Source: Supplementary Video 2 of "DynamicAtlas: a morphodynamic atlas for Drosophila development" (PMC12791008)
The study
The authors collect live and fixed whole-embryo light-sheet recordings of Drosophila melanogaster, wild type and mutant, project each embryo's surface onto a flat map, align the recordings in space and time, and measure how the surface tissue moves.

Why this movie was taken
It is one live wild-type embryo in which individual cells can be outlined and tracked, used to check tissue velocities measured by particle image velocimetry (PIV) against single-cell tracks. The grey signal is CAAX-mCherry, a plasma membrane marker. There is a single panel, a 2D map of the whole 3D surface: by the paper's convention anterior is left, dorsal is in the centre, and ventral is at the top and bottom edges, which join each other on the real embryo. Shapes and sizes near the left and right edges (the poles) are distorted by the projection. No clock or scale bar is visible in the frames supplied, and the frame interval is not stated for this movie.

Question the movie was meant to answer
How do cells across the embryo surface move and change over time, and where?

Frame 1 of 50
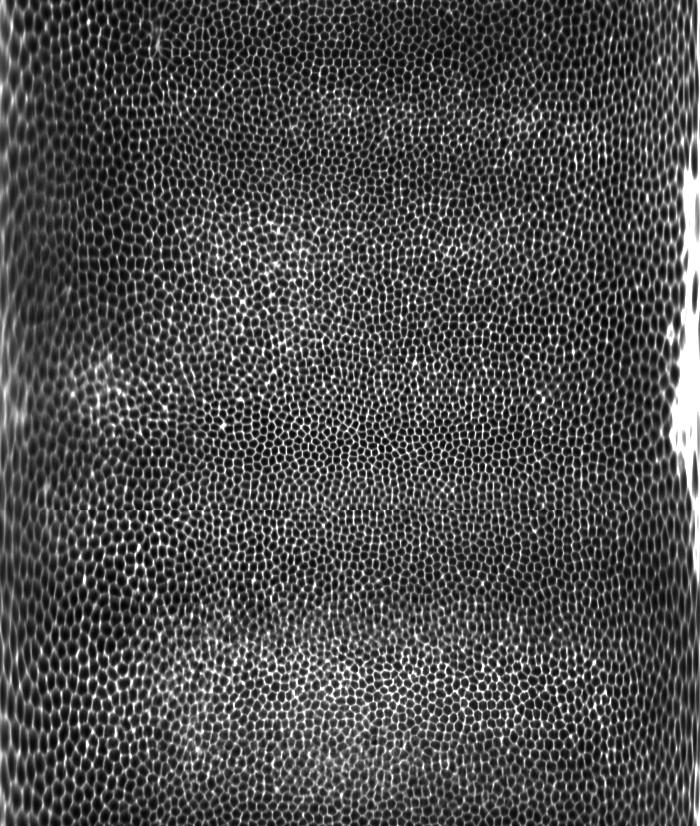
The embryo is a single epithelial sheet wrapped around a yolk, in the quiet state just before gastrulation. CAAX-mCherry, anchored in the plasma membrane by its lipid tail, outlines a continuous mosaic of small, closely packed, roughly isotropic cells. No furrow, fold or mitotic domain of enlarged, rounded cells interrupts it, so this is most likely the cellular blastoderm late in cycle 14. A surface map cannot show whether the membranes have finished growing inward and closing beneath the nuclei. The stretched cells near both poles reflect the projection.

The saturated cluster at the posterior pole is probably the pole cells, the germline precursors, which sit outside the epithelium and pack much membrane together.

From other work, about 6,000 cells form here when membrane grows down between the nuclei of a syncytium. Dorsal-ventral and anterior-posterior patterning genes then position actomyosin contractility: ventral mesoderm constricts apically and invaginates, the cephalic furrow folds in behind the head, and the germband lengthens by cell intercalation while the posterior midgut primordium invaginates and carries the pole cells dorsally and forward. Because the sheet is continuous, local forces can drive distant flow. Tracking these cells will show where motion starts and whether PIV captures it.

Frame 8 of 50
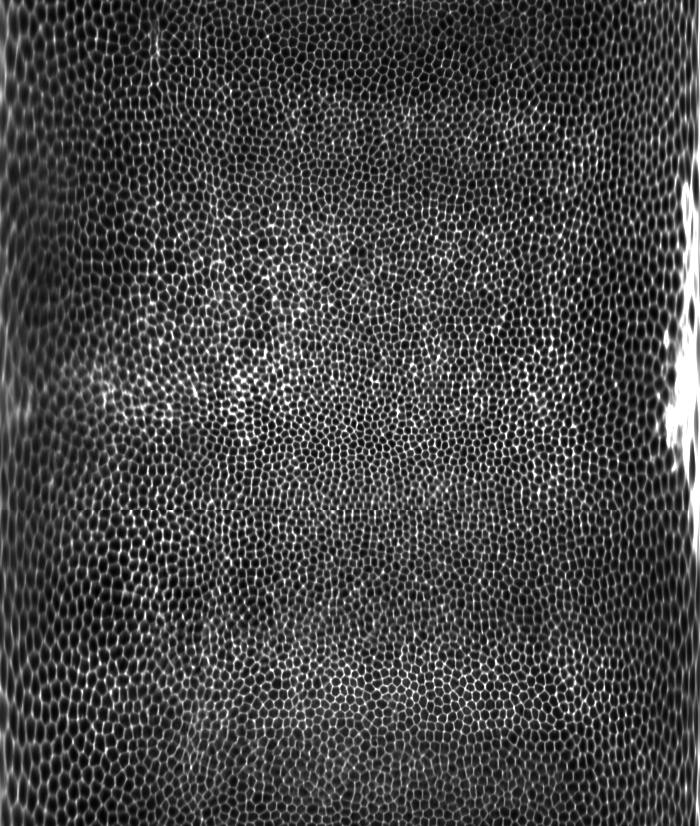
The epithelium keeps every neighbourhood intact, yet the whole sheet is already drifting slowly toward its dorsal side. On both flanks, cells have moved dorsally by about a third of a cell diameter since the first frame. Along the dorsal side, head cells have shifted tailward and posterior cells headward by up to about three-quarters of a diameter. The flow therefore converges on the mid-dorsal tissue, which has lost about 7% of its area, while ventral cells have barely changed. In other work, this slow flow with a dorsal sink and a ventral source precedes the ventral furrow and accompanies stronger basal myosin dorsally (PMC5843464); myosin is not visible here. PIV should report small but ordered velocities.

A dim strip now straddles the ventral midline, spanning roughly a fifth of the circumference, close to the known mesoderm primordium where Twist and Snail act. One half was already dim at the start; the other, next to the brightest flank, has faded since. Changing illumination could do this, and ventral apices have neither flattened nor constricted, so it is weak evidence of mesoderm behaviour.

The pole cell cluster has advanced dorsally and anteriorly by less than a cell width, no farther than the epithelium beside it, so the general drift probably carries it.

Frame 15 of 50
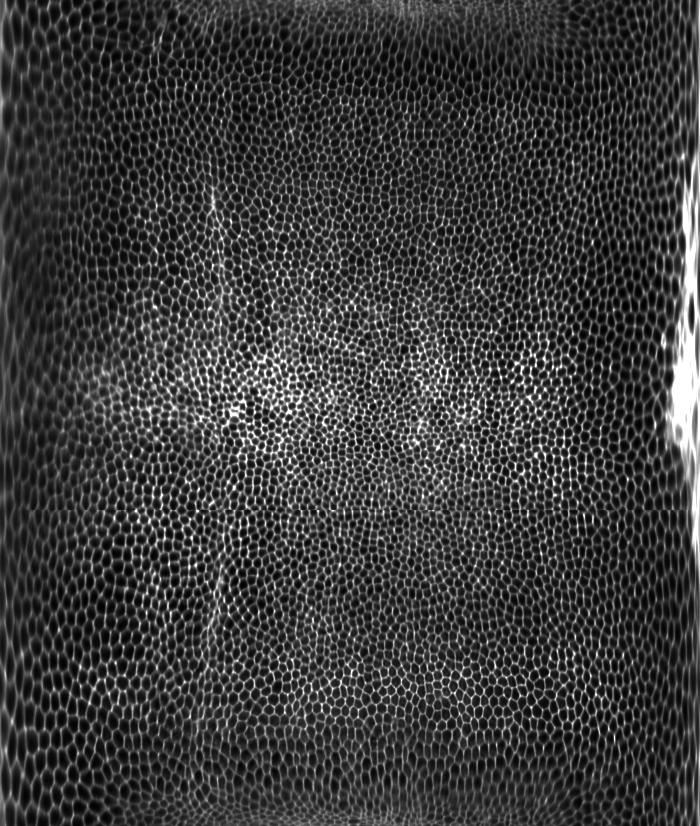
Gastrulation has begun: two tissues are starting to fold. Along the ventral midline, the outlines have become narrow, crowded and hazy, and cells in the central strip have lost about 40% of their apical area, while the strip's flanking cells have stretched toward the midline. The change built up over the second half of the interval. Mesoderm cells are probably constricting apically through medial actomyosin pulses downstream of Twist and Snail, pulling less contractile neighbours out dorsoventrally. The haze suggests that the midline is also sinking below the mapped surface. This gives the dim strip a firmer mesoderm identity.

On both flanks, about a third of the way back from the head, cells now meet along bright, sharp lines that run around the circumference. These are the early cephalic furrow, starting laterally and not yet crossing the dorsal midline. Other work places its initiator cells where Even-skipped and Buttongead overlap; they shorten and draw in their neighbours.

The flanks answer this pull by cell stretching alone: the trunk ectoderm has lengthened dorsoventrally by 10–14%, its cells have elongated by the same amount, and neighbours have stayed together, so germband extension has not begun. The dorsal side is still shrinking slowly, while the pole cells have barely advanced.

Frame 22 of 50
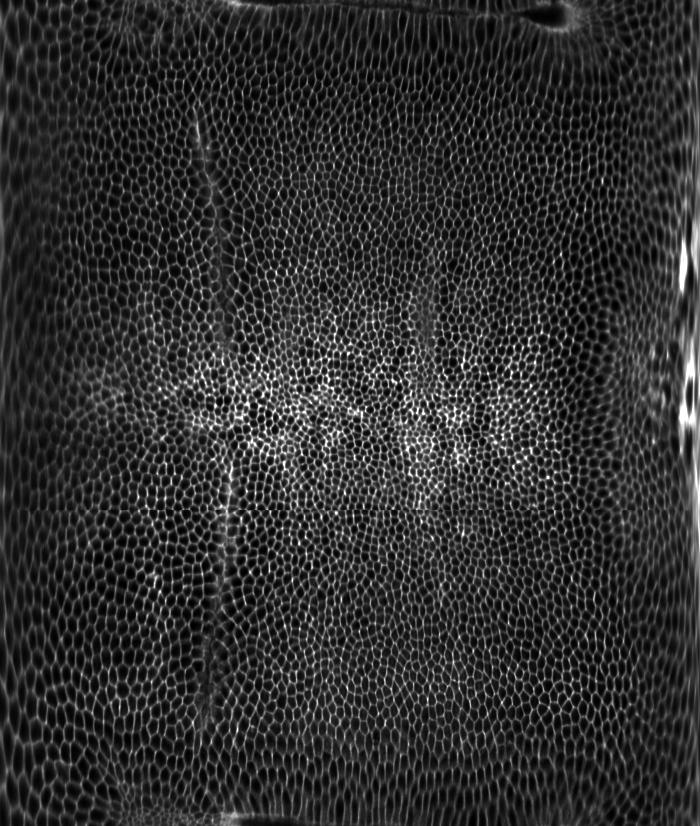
The mesoderm is now invaginating. Midway through the interval, the constricted ventral midline opened into a dark cleft that lengthened toward both ends. Its middle has since narrowed to a slit, leaving a wider, bright-rimmed opening at each end, with a patch of newly crowded, constricted cells ahead of the anterior one. Closure therefore runs from the middle outward while constriction is still spreading. The constricted apices have probably sunk inside, drawing the flanking ectoderm together: cells on both flanks sweep ventrally and have lengthened dorsoventrally by a further 15–18% without exchanging neighbours, as expected of tissue pulled passively by the mesoderm.

The cephalic furrow has lengthened ventrally and dorsally, and its bright lines now include hazy stretches where cells are probably rolling inward; a gap remains at the dorsal midline. Further back, a faint, blurred transverse band on the dorsal side may be an early dorsal fold.

Posteriorly, the saturated pole cell mass has broken up and a few bright cells have appeared farther forward dorsally, within a patch of blurred, crowded outlines. Posterior midgut cells are probably beginning to constrict apically and tilt, carrying the pole cells dorsally. The trunk ectoderm has not yet lengthened along the body axis, so germband extension has not begun.

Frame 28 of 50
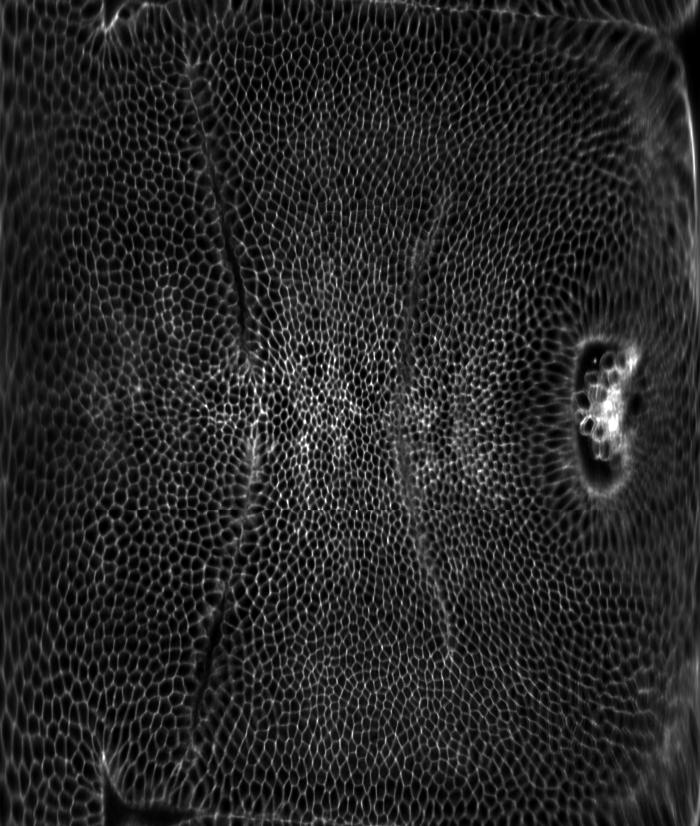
The posterior midgut is now invaginating, and early germband extension has begun. Crowded, hazy epithelium beside the pole cells first became a broad patch, then sank into a steep-walled cup holding them as a cluster. The cup moved forward dorsally as its posterior lip came into view. Surrounding cells are stretched like spokes toward it, suggesting that the primordium pulls on them. From other work, Fog signalling and myosin drive this apical constriction.

The trunk ectoderm on both flanks has lengthened along the body axis by about 13% and narrowed by 5–8%. Its cells lengthened axially by only 6–8%, so they are starting to slip past one another; few contacts have been fully exchanged. From other work, polarised intercalation is the main motor (PMC11081494), and posterior midgut invagination adds an axial pull (PMC4636290).

Ventrally, the cleft closed to a seam from its middle. Its posterior opening slid to the pole, while the constricted patch ahead of its anterior end sank into a T-shaped mouth in front of the cephalic furrow, probably the anterior midgut primordium joining the mesoderm.

The faint dorsal band has sharpened into a transverse fold. It shifted forward while the deepening cephalic furrow bowed backward and nearly closed its dorsal gap, crowding the dorsal cells between them. The advancing posterior tissue may contribute to this compression.

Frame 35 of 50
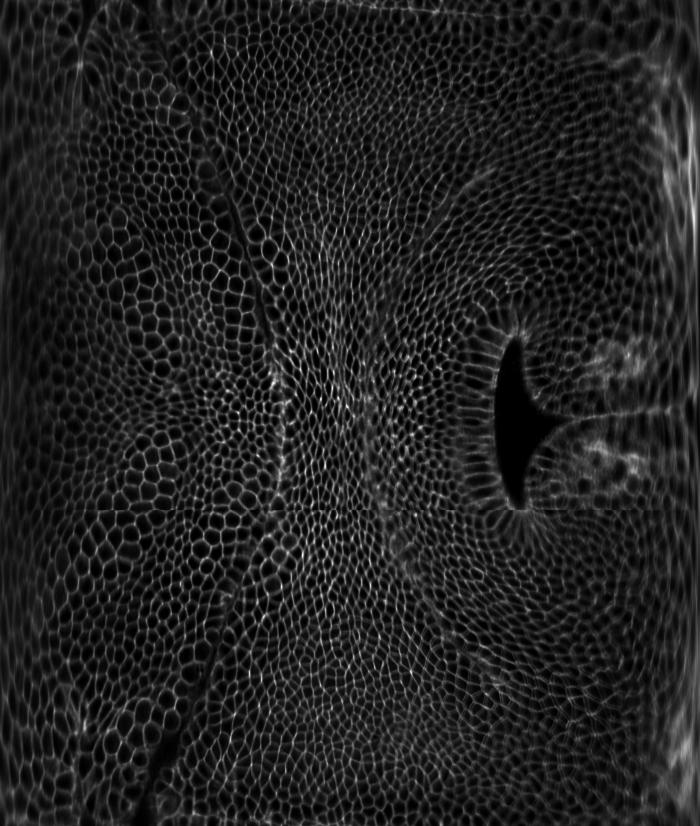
The germband is now extending rapidly onto the dorsal side, and the pole cells have been internalised. The back end of the ventral cleft rounded the posterior pole and merged with the midgut cup; within a couple of frames the pole cell cluster disappeared from the surface, leaving an empty crescent-shaped mouth. The cleft behind it then closed to a thin midline seam. The T-shaped anterior opening narrowed to a slit but has not fully sealed, and its rear now runs into the gaping ventral end of the cephalic furrow.

The flow is now rotational. The cup and the middle of the dorsal fold moved headward, while the fold's lateral ends moved tailward and cells between formed curved arcs. On the flanks, the ectoderm lengthened by about a third and narrowed by about a quarter, yet its cells lengthened only about 10%. Intercalation therefore does most of the work: at least 8–9% of followed contacts were lost, nearly all between cells that had sat head-to-tail, while new contacts formed mostly between dorsoventral neighbours. The cells also recover from their earlier dorsoventral stretch. Midgut pull probably assists. The dorsal cells between fold and backward-bowed cephalic furrow are squeezed narrow along the body axis.

Paired patches of enlarged, rounded cells appeared in the head, then a few just behind the cephalic furrow, most likely cycle 14 mitotic domains, triggered by String in other work. No division is evident yet.

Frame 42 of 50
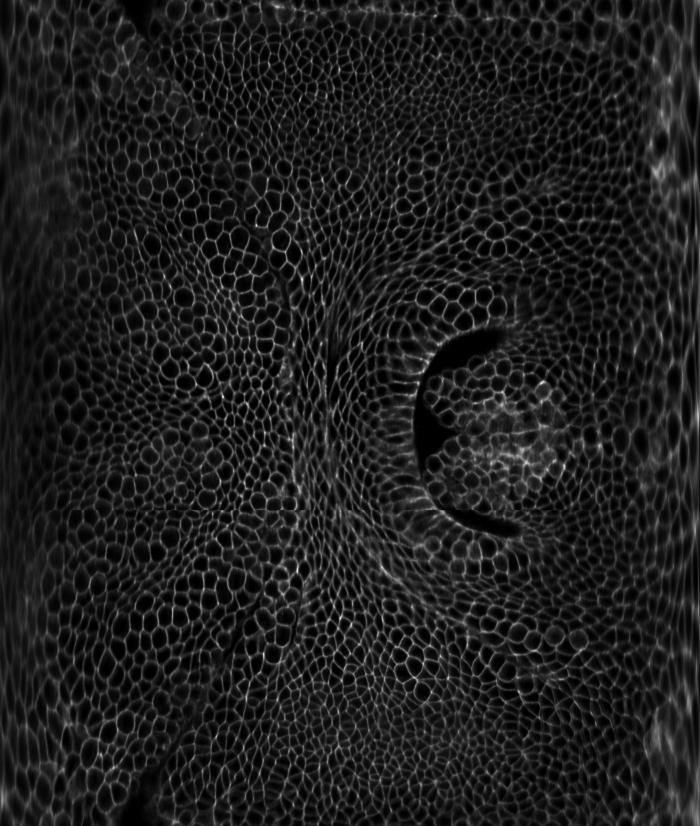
The germband is still extending at a steady pace, and a wave of mitotic rounding is now spreading through it. The midgut mouth kept moving headward while its posterior lip bulged forward, turning the open crescent into a C-shaped groove around a dome of enlarged, rounded cells. On the flanks, the ectoderm lengthened by another third, but its cells by only 3–5%, so almost all of this extension now comes from intercalation. The lip's paired hazy patches grew into the dome, whose cells are probably hindgut-forming ectoderm rounding up in a mitotic domain.

From about the middle of the interval, similar round cells appeared on both sides of the mouth, then in arcs farther laterally. A row of larger cells behind the dome may be mesectoderm entering mitosis at the midline. In the earlier head patches, cells are now dividing: single round cells elongate, pinch in the middle and become pairs of smaller cells within two or three frames. Rounding therefore did mark mitosis.

Ahead of the mouth, the dorsal fold approached the cephalic furrow, and the cells between became extremely narrow. The advancing germband probably compresses this tissue. Laterally, the cephalic furrow is less distinct, possibly beginning to unfold.

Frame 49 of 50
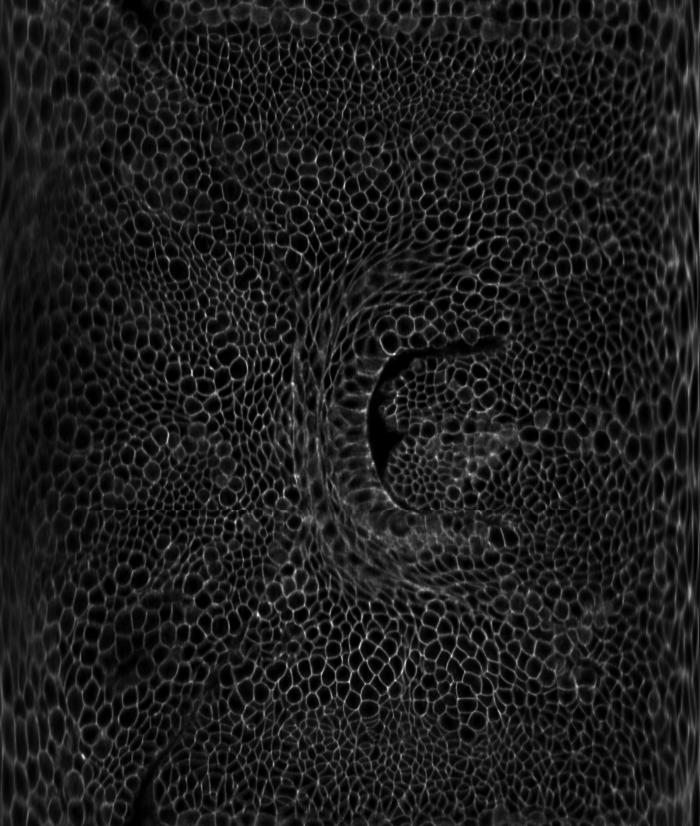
Mitosis is finishing in the tissue behind the midgut mouth while newer domains expand in the flanking ectoderm. In the dome and beside the groove, round cells elongate, pinch and become pairs within two or three frames, a direct view of cycle 14 division. One lobe of the dome divided slightly before the other, and both now consist largely of much smaller, tightly packed cells, though some round cells remain. A row of large cells now runs from the dome toward the posterior pole, and similar rows line the ventral midline, supporting their identity as mesectoderm. Laterally, separate round-cell patches have merged into broad belts; their timing probably follows local String expression.

The germband still moves headward, but its leading mouth advances at only about half its earlier speed. Flank ectoderm lengthened by about 20%, again mostly without cell elongation. The groove around the mouth has become lopsided: one limb remains open, while the other has closed under hazy, probably inward-curving tissue.

Ahead of the mouth, narrow cells form a curved band around the germband tip. Many are probably amnioserosa, whose cells in other work elongate by themselves and are aligned by the confining germband (PMC11234378), so pressure from the germband need explain only part of their shape. The cephalic furrow has largely disappeared laterally, consistent with unfolding, but clefts persist near its ventral ends.

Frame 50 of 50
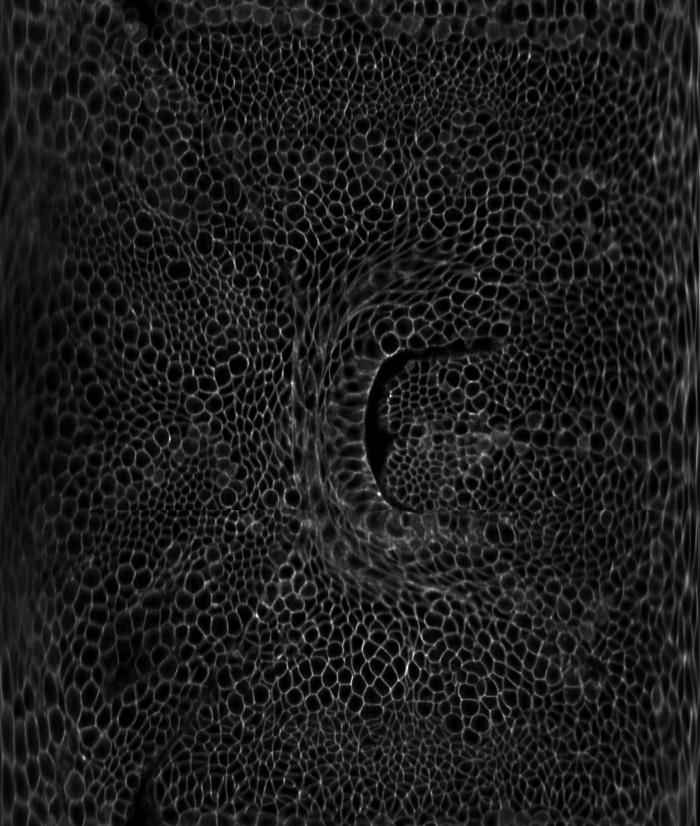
The germband is still extending in this last short step. Behind the midgut mouth, the small post-mitotic cells, the remaining round cells and the midline row of large cells all slid headward together, by about half the width of a large cell. Round cells just across the open limb of the groove, outside the germband, hardly moved, so the two tissues are sliding past each other along this border. Across the closed limb the movement instead fades over a few cell rows, so there the tissue shears as a continuous sheet.

The lip advanced more than the mouth's front edge, narrowing the opening, and the notch between its two lobes became shallower. Cells probably kept arriving from behind through intercalation, though one step is too short to see a complete exchange. Round-cell patches changed little, as expected if mitosis outlasts one frame.

Neighbours remain recognisable between these frames, which is what single-cell tracking needs. Such an abrupt change in speed across the open groove is a demanding test for PIV, which averages motion over a window. The movie ends with germband extension unfinished.

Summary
The embryo is one continuous epithelium, so local contraction and cell rearrangement move tissue far away. No frame interval is given, so times are frame numbers. Through frame 8 the blastoderm kept every neighbourhood but drifted slowly toward its dorsal side, where cells shrank, as known before the ventral furrow forms (PMC5843464). By frame 15 ventral cells, probably mesoderm, had narrowed at the midline and stretched their neighbours, and the cephalic furrow had begun laterally. The mesoderm invaginated by frame 22. By frame 28 the posterior midgut had sunk into a cup holding the pole cells, a T-shaped opening had formed at the anterior end of the ventral cleft, a dorsal fold had formed, and germband extension had begun. By frame 35 the pole cells had left the surface and the germband was extending rapidly along the dorsal side, mainly through intercalation, probably helped by midgut pull. Mitotic rounding, probably timed by String, appeared in the head by frame 35 and the germband by frame 42, and round cells then split into pairs. Around the midgut mouth, small post-mitotic cells had largely replaced round ones by frame 49. Extension had slowed to about half its peak speed and was unfinished at frame 50.

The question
The movie largely answers it. It shows where tissue moves and in what order: slow dorsal drift (1–8), ventral convergence and furrow initiation (8–22), forward movement of the midgut cup (22–28), then curved lateral flow and germband advance (28–50). It also shows how cells change. Flank cells first stretched dorsoventrally without losing neighbours (8–22). From frame 28 to 42 the flank ectoderm lengthened by about a third every seven frames, while its cells lengthened only 10%, then 3–5%; lost contacts were mostly between head-to-tail neighbours, the signature of polarised intercalation. Limits remain: internalised cells leave the map, the poles are distorted, and speeds have no physical units. This movie alone shows no tracks or PIV vectors, so it cannot validate PIV. The companion movie marks tracked cells, but they fall from about 5,500 to 1,500, with few left around the midgut groove, where motion changes most abruptly.

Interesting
1. The midgut groove lost its left-right symmetry: both limbs were open at frame 42, but one was covered by hazy tissue by frame 50. Tissue slides sharply across the open limb and shears gradually across the closed one. This could reflect uneven pull, a twisting germband, or a slightly rolled embryo. The asymmetry is clear, its cause is not. Comparing its side across many embryos, with a myosin reporter, would separate chance from bias.

2. The cephalic furrow and dorsal fold approached each other as the germband advanced, and the furrow then largely flattened laterally (frames 28–50). Folds may take up colliding tissue. Mutant and cauterisation experiments support this for the cephalic furrow, with mitotic domains as a second source of compression (PMC12527948); for dorsal folds it is only proposed (PMC12527943). I am moderately sure of the link. Blocking the dorsal fold alone would test it.

3. Round cells line the groove and flank the germband while it advances (frames 42–50), although extension slows as mitosis spreads. Mitotic rounding might soften tissue, hinder intercalation, or merely coincide. I have low confidence. *string* mutants, which lack these divisions, or local String expression, combined with strain maps, would test it.

